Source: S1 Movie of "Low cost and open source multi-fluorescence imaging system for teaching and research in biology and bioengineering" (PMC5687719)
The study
The authors build a cheap imaging box (Raspberry Pi colour camera, 470 nm LEDs, acrylic filters), with matching DNA parts and Python code, and try it on several kinds of bacterial experiment.

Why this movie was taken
It is a test with engineered cell-cell signalling. E. coli TOP10 are spotted in wells outlined by hydrophobic ink on a permeable ISO-GRID membrane lying on LB agar. The grid confines cells, while small molecules can pass through the agar between wells. "Sender" cells carry enzymes making C6 or C12 homoserine lactone (LuxI or LasI) and are labelled with mBeRFP (red). "Receiver" cells carry LuxR or LasR and a lactone-responsive promoter driving a reporter: sfGFP (green) for C6, CyOFP1 for C12. The plated layout and the strains used in this particular movie are not stated. One whole-plate colour view; clock in hours, 0.0 to 57.9 h, roughly 20 min per frame (calculated). No scale bar.

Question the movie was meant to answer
Can the device follow sender and receiver fluorescence over time, and do receivers respond, where and when?

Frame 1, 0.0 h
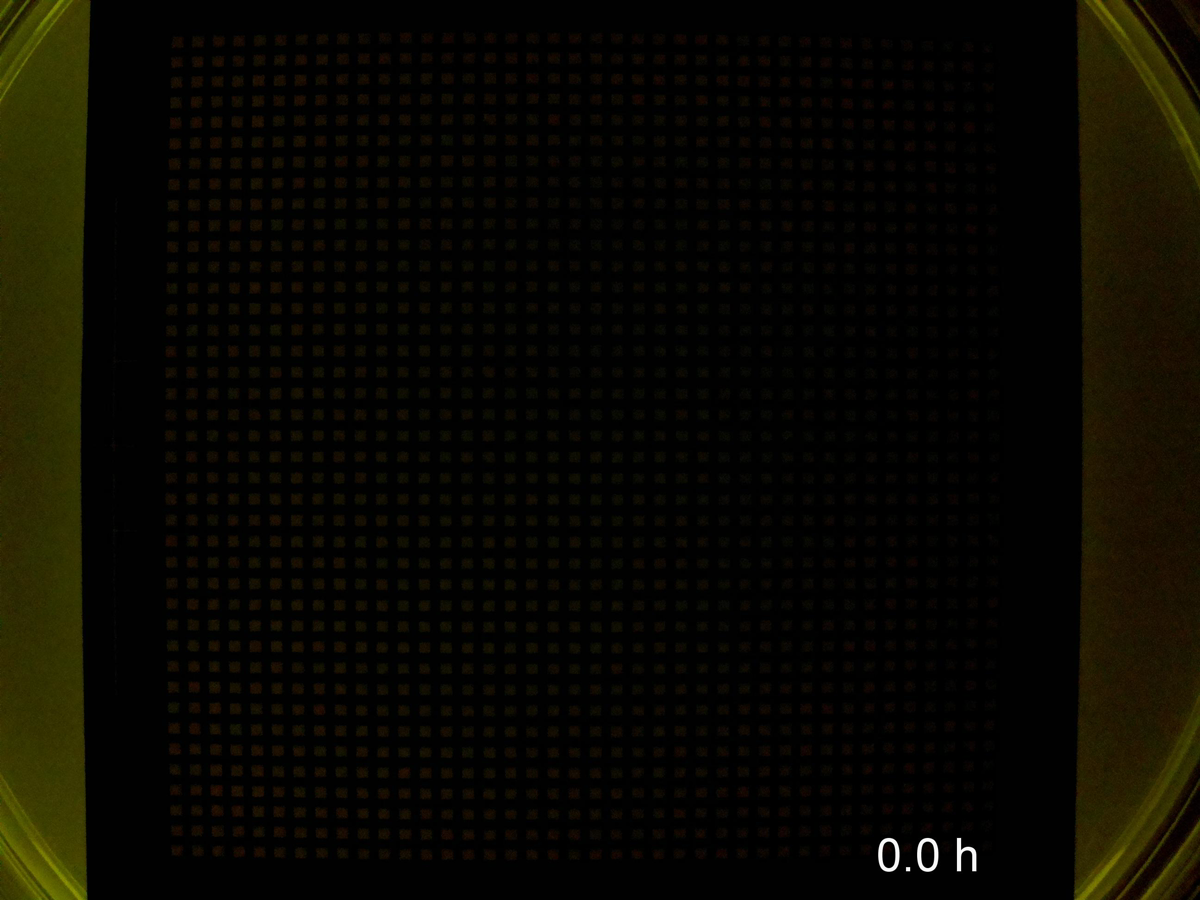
The system is a two-part conversation between engineered E. coli populations, each held in small wells by hydrophobic ink and fed through the membrane by the LB agar beneath. Sender cells carry LuxI or LasI, enzymes known to build homoserine lactones (C6 or C12) from S-adenosylmethionine and acyl groups of fatty acid metabolism. Lactone leaves the cells and diffuses through the agar. In receivers it binds LuxR or LasR, which then activates the promoter driving sfGFP (C6) or CyOFP1 (C12). mBeRFP marks where senders grow, whereas the receiver reporters report that the signal has arrived and been read. The experiment asks whether receivers respond, and whether their timing and distance from senders fit a diffusing signal.

At 0.0 h senders are barely detectable and no receiver responds. A block of nine wells and a line of three near one edge are, as groups, about a fifth brighter in the mBeRFP band than the wells around them, probably because the spotted cells already carry some mature mBeRFP; no single well stands out by eye. Otherwise the wells share a faint glow, stronger toward one side of the plate, and the exposed agar beyond the membrane glows more, so this is probably medium and membrane autofluorescence under uneven lighting. Darkness cannot yet separate empty wells from uninduced receivers, so the receiver layout remains hidden.

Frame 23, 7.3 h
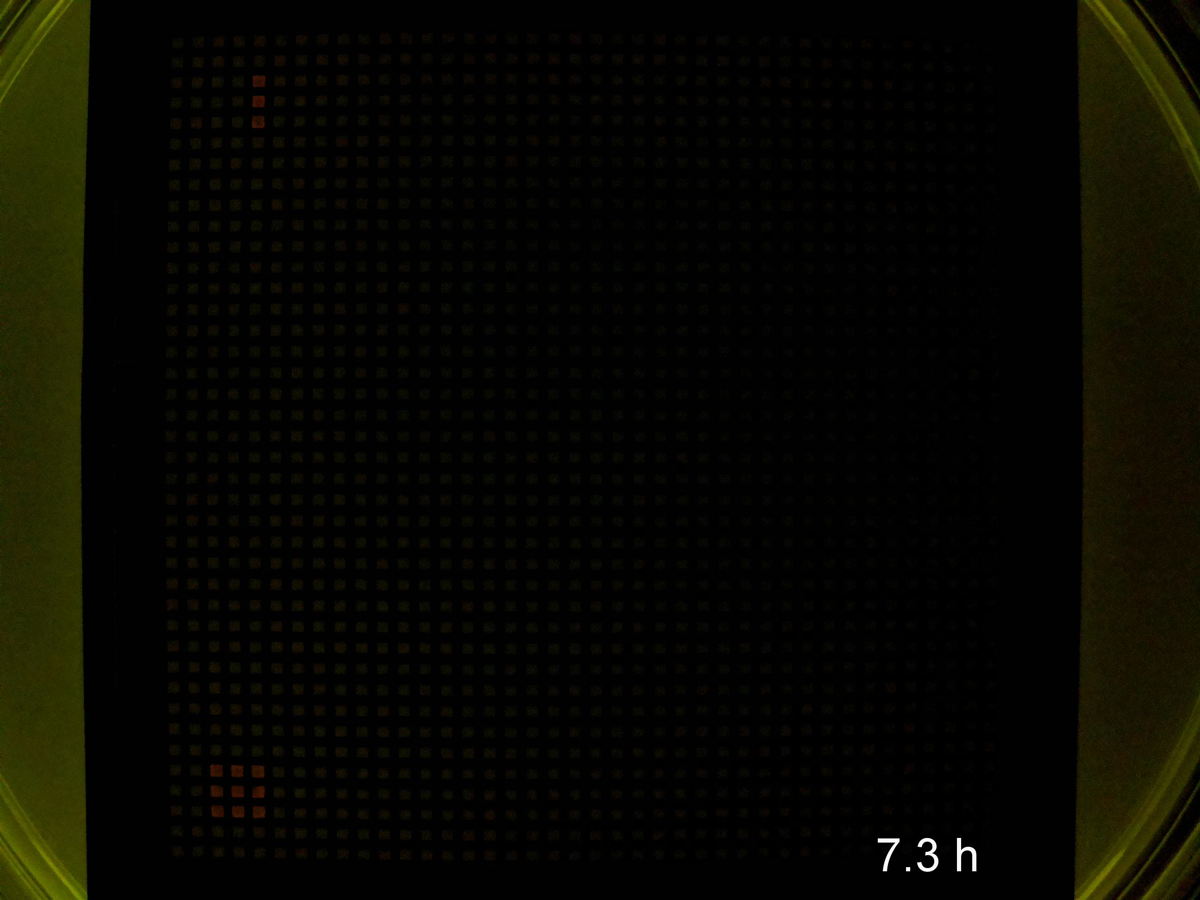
Sender populations are growing and accumulating mature mBeRFP, so part of the plating layout now appears clearly. The nine-well block and the three-well line rise above every neighbouring well by about 1 to 2 h and reach roughly three times background by 7.3 h. The gradual rise fits cell division on LB plus mBeRFP synthesis and chromophore maturation, which one image channel cannot separate. The similar timing in both groups suggests comparable inocula; they may be the C6 and C12 senders, but both carry mBeRFP, so this is a guess. Signal stays within sharp well borders, consistent with the ink confining the cells.

mBeRFP reports senders, not lactone. LuxI or LasI is probably already releasing signal, yet no wells nearby show a clear receiver response. Lactone may still be below threshold, receivers too sparse or their reporter immature, or those wells may be empty. Weakly lit senders farther across the plate could also be missed.

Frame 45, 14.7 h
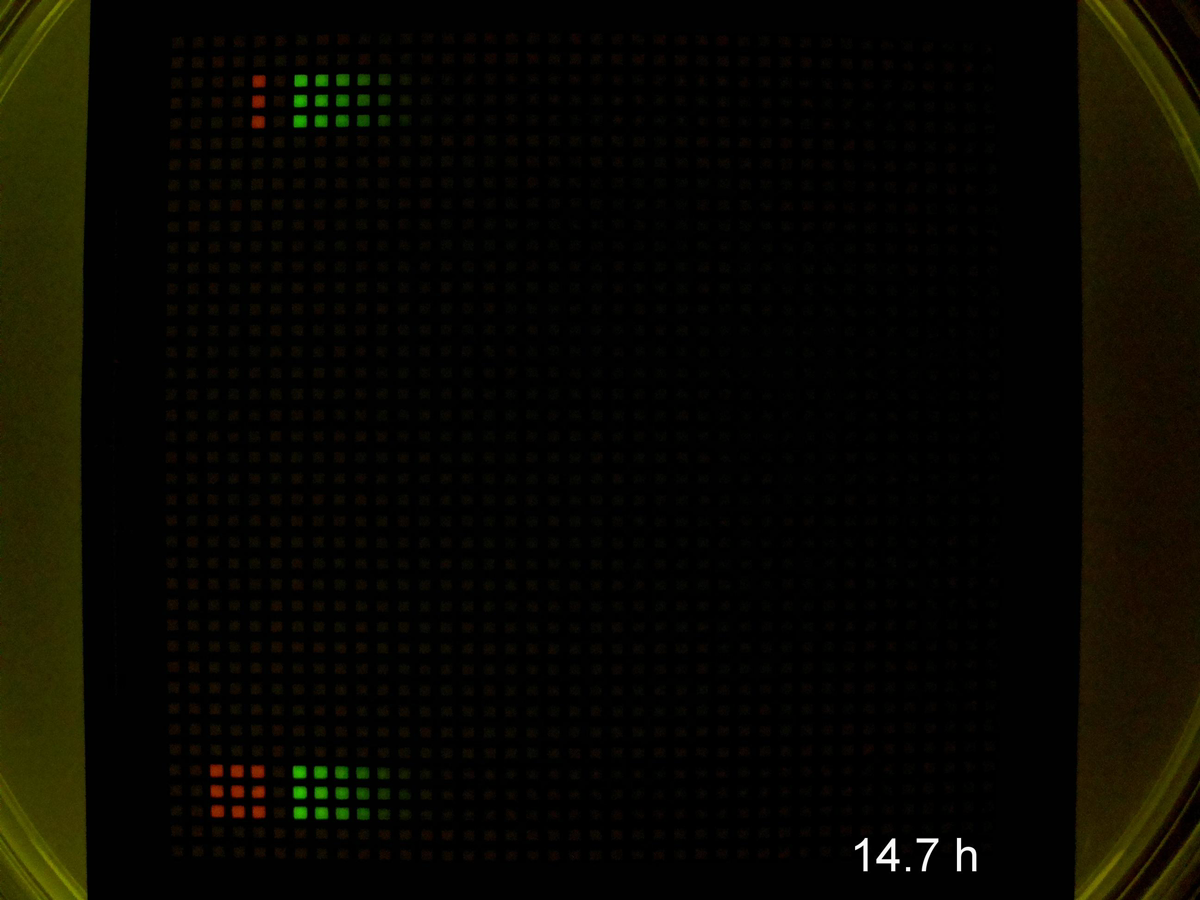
Receivers are now reading the senders' signal, and the response spreads outward well by well. Beside both sender groups, across a one-well gap, the nearest receiver column is faintly above background by 8.7 h and clear by 9.7 h. The next follows by about 10 h, and by 14.7 h five columns are lit and a sixth is emerging, each dimmer with distance. This order fits lactone diffusing through the agar and crossing each column's activation threshold in turn. The described receivers carry no synthase, so relay is unlikely; the plate's shallow lighting gradient cannot account for so steep a decline.

The reporter has the colour balance of sfGFP colonies in the same study, not of its CyOFP1 colonies, in both places. Both pairs are therefore probably C6/LuxR, which weakens my earlier C6-versus-C12 guess. Nine sender wells produce nearly the same timing and reach as three, perhaps because the closest senders dominate or receiver readiness limits onset. mBeRFP more than doubles.

Receivers also begin to show themselves without responding. Beyond the lit columns, wells in the same rows now glow about a fifth less than wells alongside, out to about the twenty-ninth column, having matched them at the start. Growing cells there are probably shading or consuming the medium's autofluorescence.

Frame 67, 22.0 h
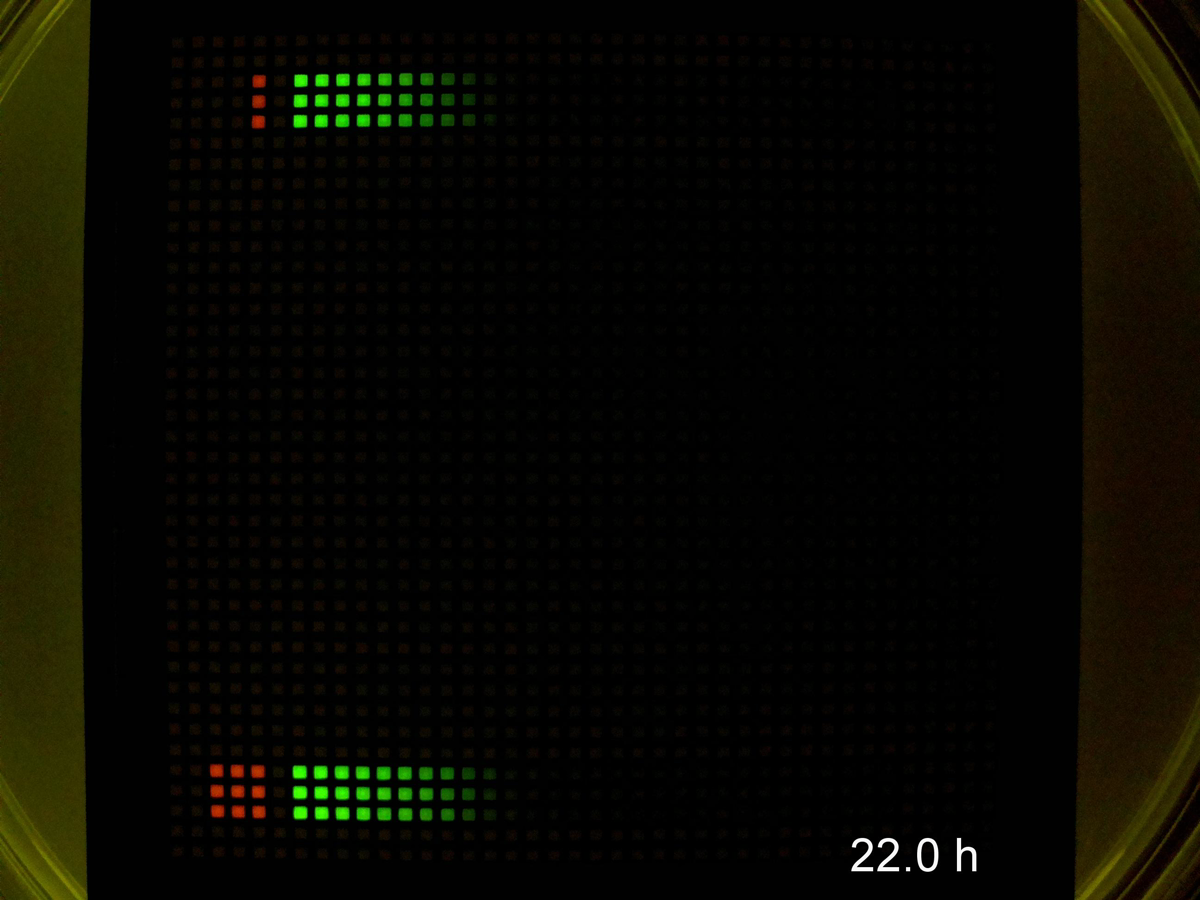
Receivers farther from the senders are now switching on in turn, while those already responding keep accumulating sfGFP. The response moves from an emerging sixth column to a faint tenth in both groups. That is four columns in about 7 h, against five in the previous 6 h. This modest slowing fits a diffusing lactone gradient that flattens with distance, though declining receiver metabolism could also contribute. The nearest four columns are now almost equally bright, from promoter saturation, halted growth or camera clipping.

The unlit part of each row has darkened to roughly half the glow of the wells alongside, evenly out to about the twenty-ninth column. Receivers therefore probably grew along the whole row at a similar pace, so the order of switching points to lactone arrival, not receiver readiness, as the main timer. Their silence beyond the front also argues against a leaky promoter. Newly lit cells evidently still make protein this late. Wells flanking the rows show neither response nor darkening, so they probably hold no receivers.

Sender mBeRFP rises by only about a quarter after more than doubling in the previous interval, suggesting approach to stationary phase, but it cannot show whether lactone synthesis continues. Nine and three sender wells still give nearly equal reach.

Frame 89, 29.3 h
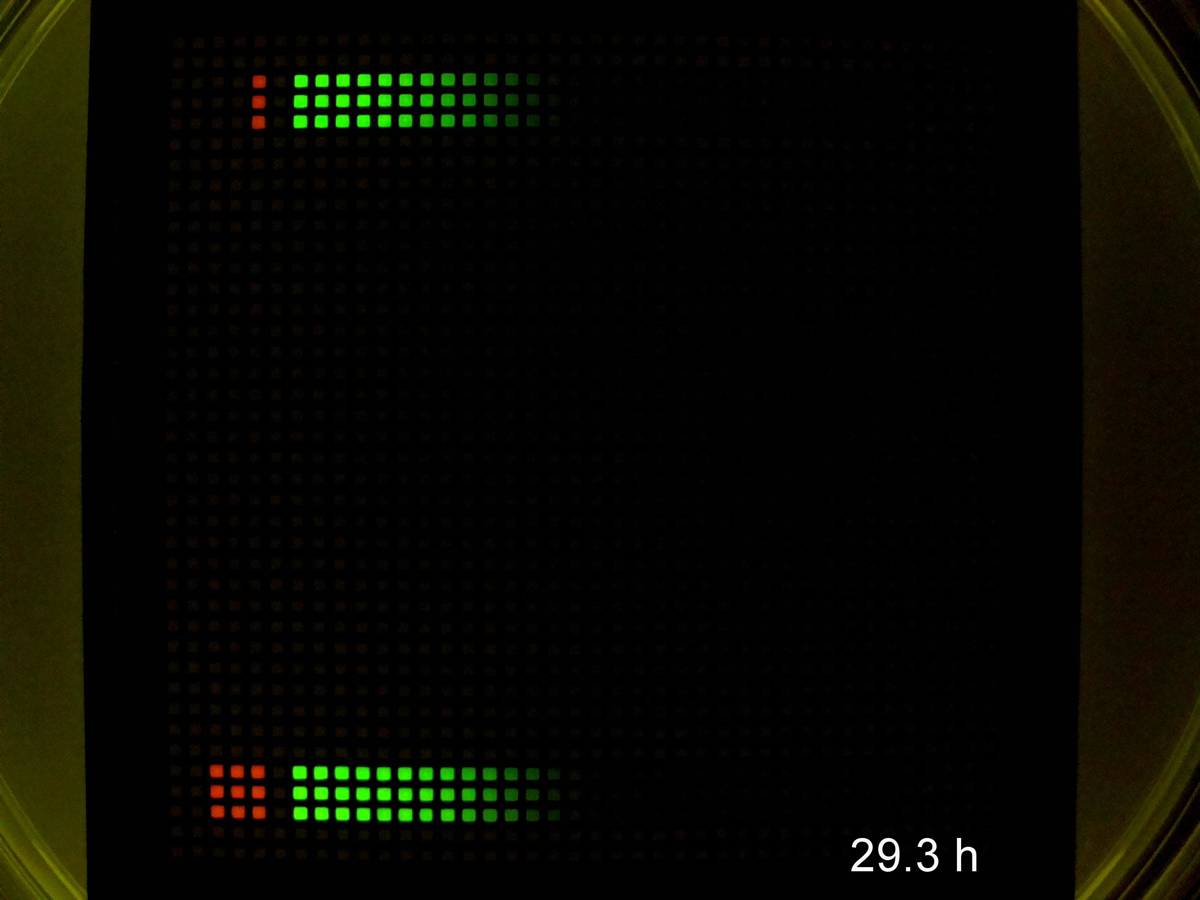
Lactone is still carrying the response outward into receivers that remain able to make sfGFP almost 30 h after plating. Beside the three-well sender group the front moves from the tenth to a faint thirteenth column. Beside the nine-well group the thirteenth is clearer and a fourteenth is barely emerging. The squared distance from the nearest senders has grown roughly evenly since 14.7 h, as expected for diffusion, though detection limits make this only a rough test.

Columns five to eight have brightened toward the level of the nearest four, so receivers that saw lower or later lactone are catching up. This makes the near plateau a poor measure of local dose, since accumulated stable sfGFP or camera clipping could flatten it.

My note of nearly equal reach needs softening: the nine-well group now leads by up to one column, probably from greater total lactone output. Sender mBeRFP is essentially steady, so it does not show whether synthesis continues or earlier lactone is merely spreading.

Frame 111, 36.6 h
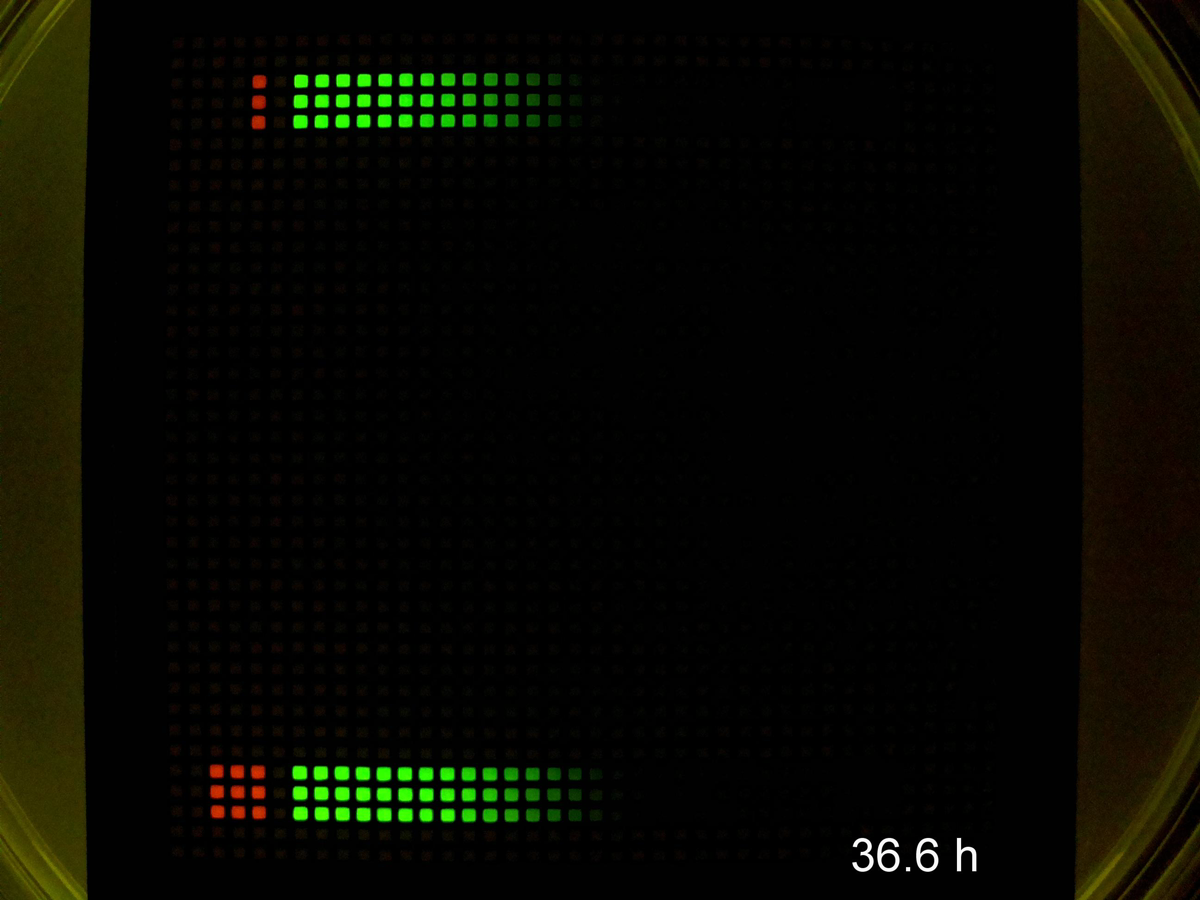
Lactone is still reaching new receivers, but the response now advances more slowly, one and a half to two columns in 7 h compared with three in the previous interval. Beside the three-well senders the fourteenth column is now faintly lit and the fifteenth barely emerging; beside the nine-well group the fifteenth is visible and the sixteenth barely so, a lead of about one column. The squared distance gained is a quarter to a third less than before in both rows, whether the front is judged by faint or bright wells, so misjudging the faintest column is not enough to explain it. Diffusion from a steady source would keep that gain roughly constant, so a brake is beginning to show.

Several brakes are possible: ageing receivers may make less sfGFP, senders may make less lactone, or lactone may be breaking down. Lactone rings are known to open faster as pH rises (PMC10202320) and E. coli growing on LB is known to make it alkaline, but nothing here tests that.

Columns nine to thirteen have brightened steadily, so already responding receivers are still accumulating sfGFP. Near-column sfGFP and sender mBeRFP are essentially unchanged.

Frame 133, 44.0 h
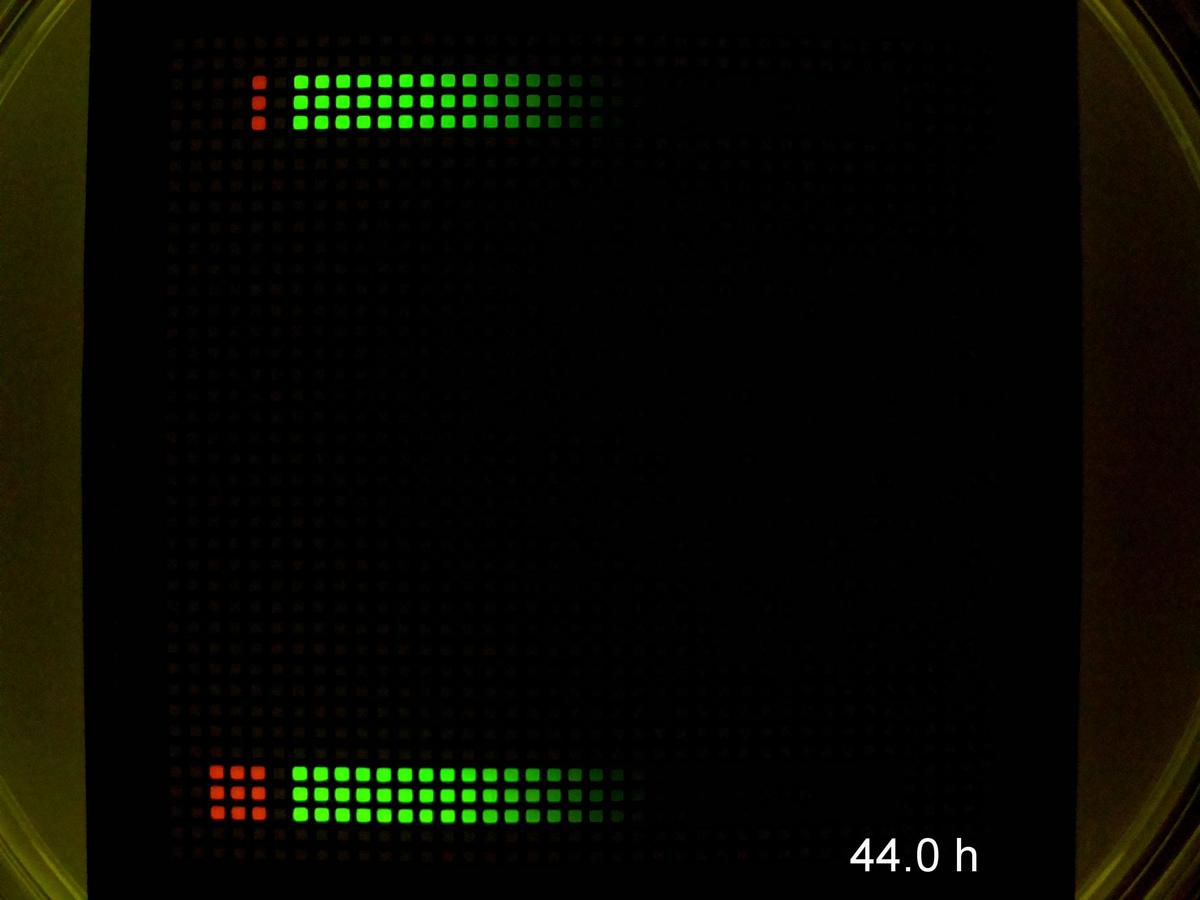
Receivers at the far edge are still switching on, but the front has slowed again, to about one column in 7 h. The fifteenth column is now faintly lit and the sixteenth barely emerging beside the three-well senders; beside the nine-well group these are the sixteenth and seventeenth, so its lead of at least one column persists.

The squared distance gained is about half that of the intervals before 29 h in both groups, which strengthens the case for a brake beyond diffusion. The slowing is not confined to the edge. Columns ten to thirteen, still well below the plateau, brighten at about half the rate of the previous interval. They lie closer to the senders than the front, so they should be bathed in more lactone than the wells just switching on. Fading protein synthesis in ageing receivers is therefore a likely contributor; E. coli in stationary phase is known to cut protein synthesis sharply (PMC4717247). Waning lactone output or lactone breakdown could act as well.

Receivers are not shut down: roughly columns ten to sixteen have gradually brightened, so sfGFP is still being made or maturing there. The nearest columns remain at their plateau and sender mBeRFP is unchanged, consistent with stable protein in non-growing cells.

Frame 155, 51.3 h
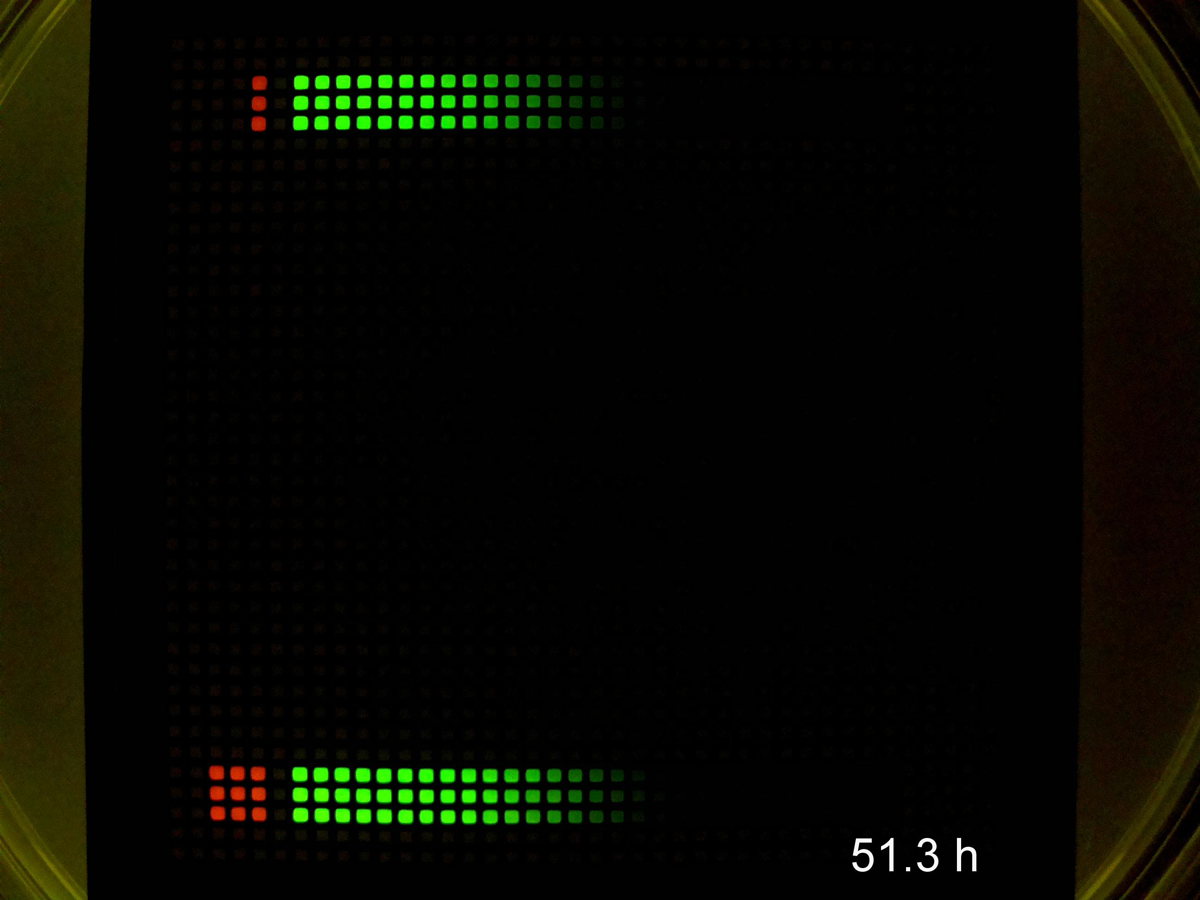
Receivers at the far edge are still building up sfGFP more than 50 h after plating, but the response gains little more than half a column in 7 h. Beside the three-well senders the sixteenth column is now faint and the seventeenth barely emerging; beside the nine-well group these are the seventeenth and eighteenth, so its small lead holds.

The front has now slowed in three successive intervals, so a brake beyond simple diffusion is well supported. Columns ten to fourteen again brighten at only about half the previous rate, and their slowing together despite different distances suggests something shared, such as ageing receivers. Weaker lactone supply and lactone loss remain possible. The visible edge may also lag the lactone: farther receivers could have sensed it hours ago and only now hold detectable sfGFP.

Columns from about the tenth outward brighten slightly. Since sfGFP is known to mature within tens of minutes in oxygen, this more likely reflects continuing synthesis than the slow maturation I allowed earlier. Nearer receivers and sender mBeRFP are essentially unchanged.

